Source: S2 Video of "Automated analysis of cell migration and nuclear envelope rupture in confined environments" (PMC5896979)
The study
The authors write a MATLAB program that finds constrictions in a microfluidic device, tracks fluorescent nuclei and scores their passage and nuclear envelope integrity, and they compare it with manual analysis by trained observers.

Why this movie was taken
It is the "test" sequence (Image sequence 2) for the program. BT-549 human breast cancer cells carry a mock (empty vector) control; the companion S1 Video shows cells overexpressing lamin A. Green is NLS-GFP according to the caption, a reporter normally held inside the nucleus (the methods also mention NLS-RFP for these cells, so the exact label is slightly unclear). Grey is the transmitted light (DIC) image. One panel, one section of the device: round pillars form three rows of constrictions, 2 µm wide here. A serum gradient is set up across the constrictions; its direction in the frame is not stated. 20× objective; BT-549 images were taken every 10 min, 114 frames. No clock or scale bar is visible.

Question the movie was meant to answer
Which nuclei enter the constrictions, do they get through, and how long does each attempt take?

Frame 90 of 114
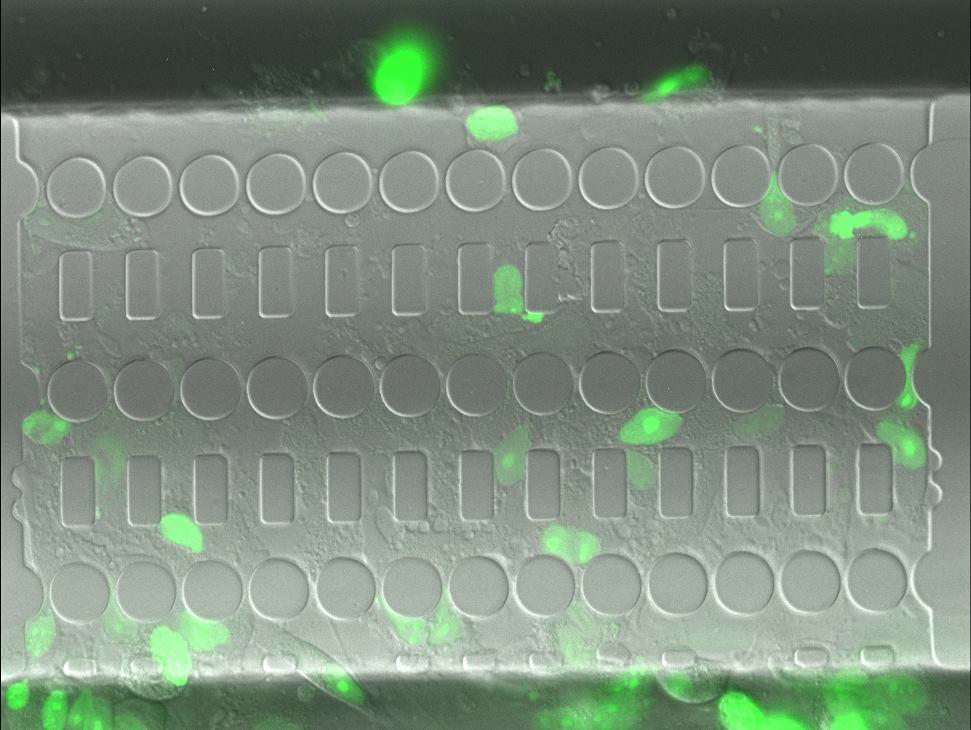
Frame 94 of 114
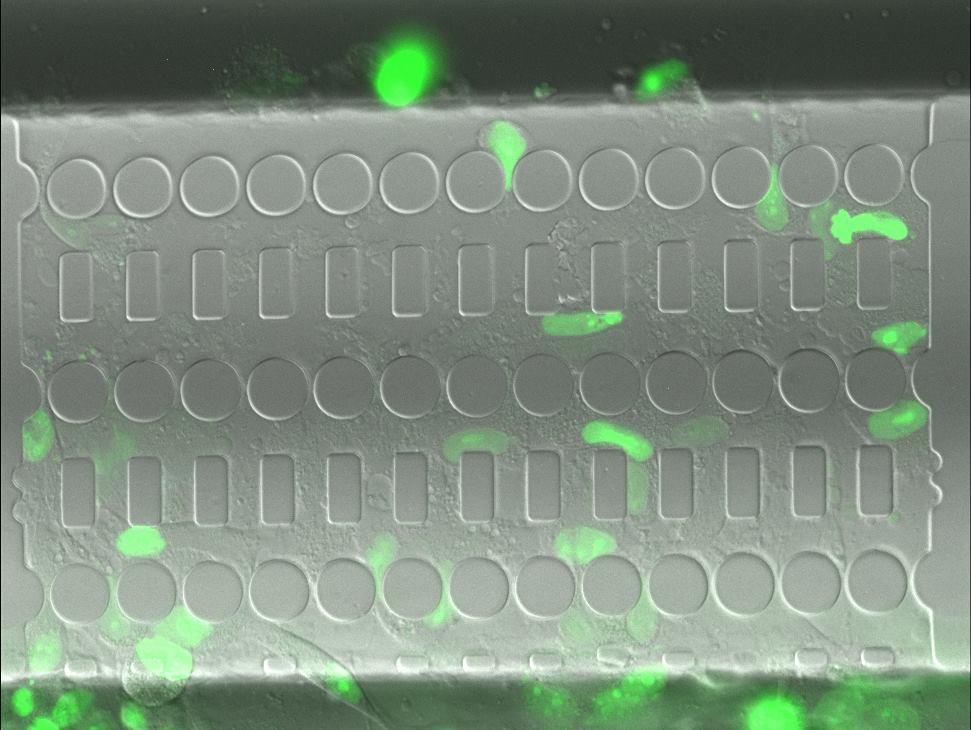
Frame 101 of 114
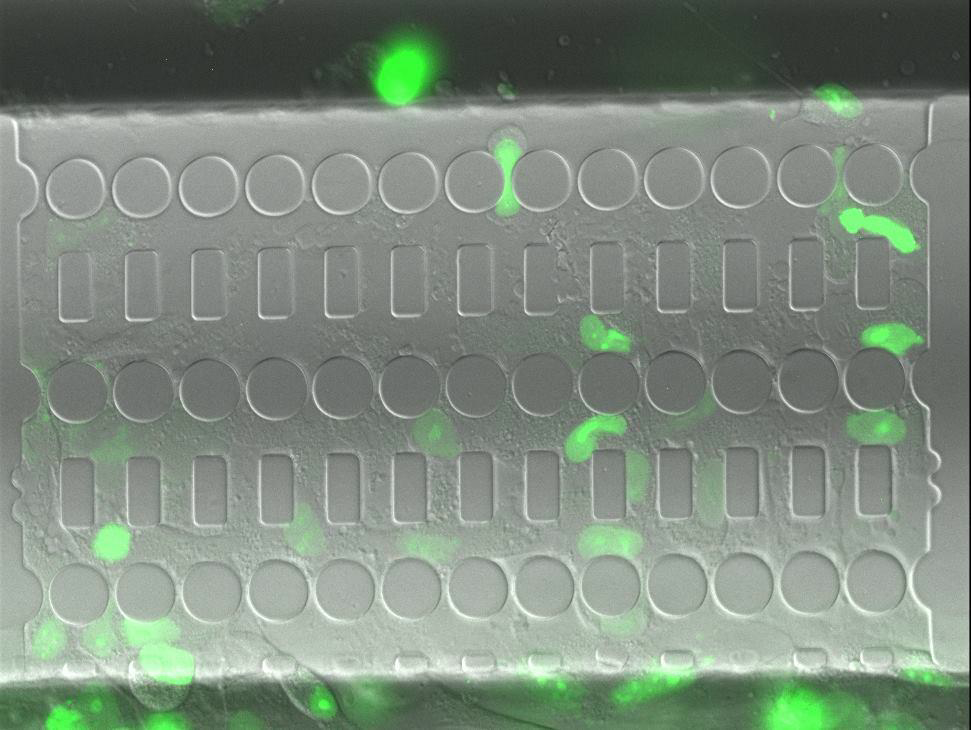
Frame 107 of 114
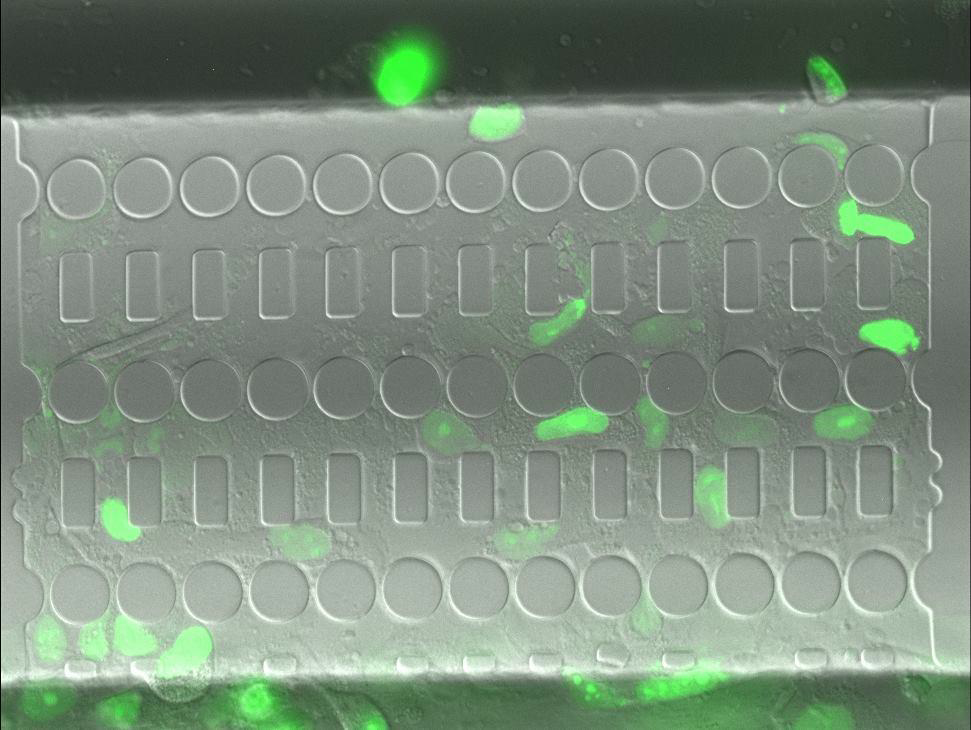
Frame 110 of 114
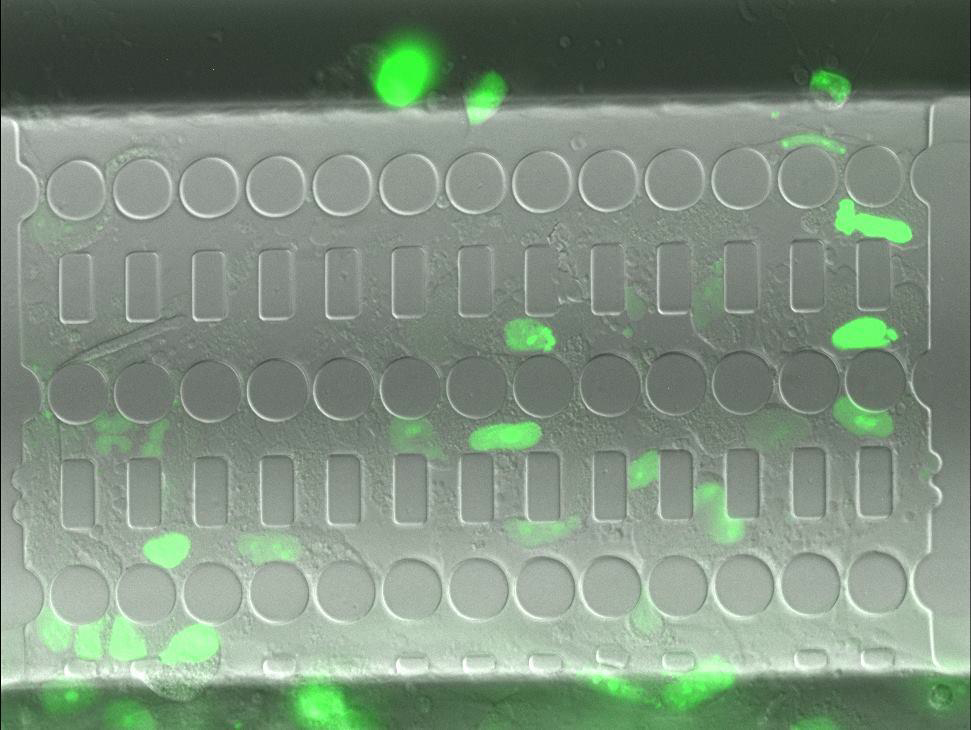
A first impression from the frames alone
NLS-GFP stays dispersed for about three hours, then several bodies recover it. Seen: the nucleus loses its outline within about 10 minutes while not visibly inside a gap. The reporter stays spread through the cell, then three compact bodies in two groups refill and together regain most of the earlier signal. Inference: prolonged mitosis with uneven or multipolar division between pillars fits best. Micronucleation after an abnormal exit, or rupture followed by nuclear fragmentation, remain possible. A program that scores envelope integrity from NLS-GFP alone could call this a rupture with late repair.

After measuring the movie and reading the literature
Cancer cell between pillars forms three nuclear units
One breast cancer cell with a large nucleus lost its nuclear outline for about three hours and then formed three separate nuclear units instead of two, most likely a slow three-way division, although neither chromosomes nor a spindle could be seen.

This rests on one cell in one movie, and the decisive tests, a chromatin marker and a spindle marker, cannot be run on this file. Transmitted light shows neither a chromosome plate nor clear furrows. What follows is nuclear units, not proven daughter cells.

The pale nucleus below the middle row is among the largest sampled in this field, 2199-2359 px against a median of 1526. It pushed into a 2 µm gap in frames 66-73 and withdrew. About 150 minutes later, between frames 88 and 89, its outline was lost within one interval, away from any gap. The reporter stayed as a shapeless patch for 18 frames, about three hours. That phase was not entirely flat: the patch grew somewhat from frame 95, then dispersed again at 106.

At frame 107 three dim bodies appeared in a triangle, clear at the three lower thresholds tested but not at the two higher. Two then touched in an X shape for some 50 minutes. Between frames 112 and 113 the left group fell from 32k to 15k while a 21k body appeared above the gap, where nothing had been above threshold. At the end there are three separate units whose sum, 58k, matches the mother, 48-60k. The right unit is bilobed, so a strict body count gives four.

The best reading is a prolonged mitosis with three-way segregation, about 75%. Failed cytokinesis, or a two-way division with lobed daughters, remain possible; the paper's own S4 Fig shows ordinary daughters looking bilobed. Rupture is unlikely: Figs 1C and 4 show ruptures in the gap that leave a single refilling nucleus.

The first reader's observation holds, and is understated. The mis-scoring caution is already in the source paper, which illustrates mitosis mistaken for rupture and describes a two-daughter rule. This cell is not reported there, and its classification is not available, since this sequence is used only for transit times.

Slow three-daughter divisions in confined HeLa cells are known, and BT-549 carries extra centrosomes. What remains is one example in another line and device, with a new unit crossing a gap within about an hour. No cause is tested; polyploidy or extra centrosomes would suffice. S1 showed no similar event, but without an ordinary division as positive control that absence is weak. The next step is H2B and tubulin imaging, counting three-way divisions among pillars and in the open reservoir.

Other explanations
1. Mitotic exit with failed or partial cytokinesis, giving one or two multinucleate cells, about 12%. For: touching X shape at 108-112, bilobed units, no resolved furrows. Against: units separate widely and one crosses a gap by itself, though a nucleus can move within a shared cytoplasm.
2. Two-way mitosis with lobed or fragmented daughters, about 8%. For: two groups at 108-112; S4 Fig shows both daughters of an ordinary division bilobed; right unit bilobed here. Against: three bodies already at 107 (low thresholds), and the left group then splits with matching signal loss and gain.
3. Four-way segregation, about 2%: four bodies at most thresholds in 113-114, but only three at 107.
4. Interphase rupture with fragmentation, about 2%. For: gap contact 150 min earlier; partial regrowth of the patch from frame 95; the neighbouring C-shaped nucleus lost its reporter from frame 96. Against: ruptures shown in Figs 1C and 4 occur in the gap and leave one refilling nucleus.
5. Bodies from other cells, about 1%: summed signal matches the mother and nothing sits above the gap before 113.
6. Artefact, below 1%.

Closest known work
Nearest opened: PMC3382600. HeLa cells confined to 3-7 µm height: mitoses beyond 140 min, 3-5 daughters, about half of divisions at 3 µm against under 1% unconfined. Same: slow, three-way division under confinement. Differs: HeLa, compressed posts, many cells counted, no NLS reporter, no migration. Left as new: one BT-549 example in a pillar migration device, with one of the new nuclear units crossing a gap within about an hour.
PMC3858562 (opened): BT-549 has extra clustered centrosomes; declustering drugs give multipolar spindles. Same line, likely mechanism; fixed, drug-treated cells.
PMC5896979 (source, opened): two-way mitosis mistaken for rupture.
Search results only, not opened: PMC3208627 (p53 and multipolar mitosis in tetraploid cells), PMC2289843 (near-random segregation in multipolar divisions), PMC4773363 (one-to-four division), PMC2719800 (multipolar anaphase very rare).

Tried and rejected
- Loss-event search in both movies; candidates viewed were mostly constriction passages or missed jumps, none a clean two-way division.
- Left C-shaped nucleus as donor: it loses its own reporter from frame 96 (69k at 95, 31k at 97, 11k at 114) and does not recover. Its event is unresolved and it is not needed for the mass balance.
- Dim cell above the gap as source of the upper body: no signal there in frames 110-112.
- Furrows and plates in flattened DIC: not resolved.
- Unmasked totals and raw-green check: unreliable because of block noise and a passing bright cell.
- My first draft called the dispersed phase flat; a check shows partial regrowth, so that was withdrawn.

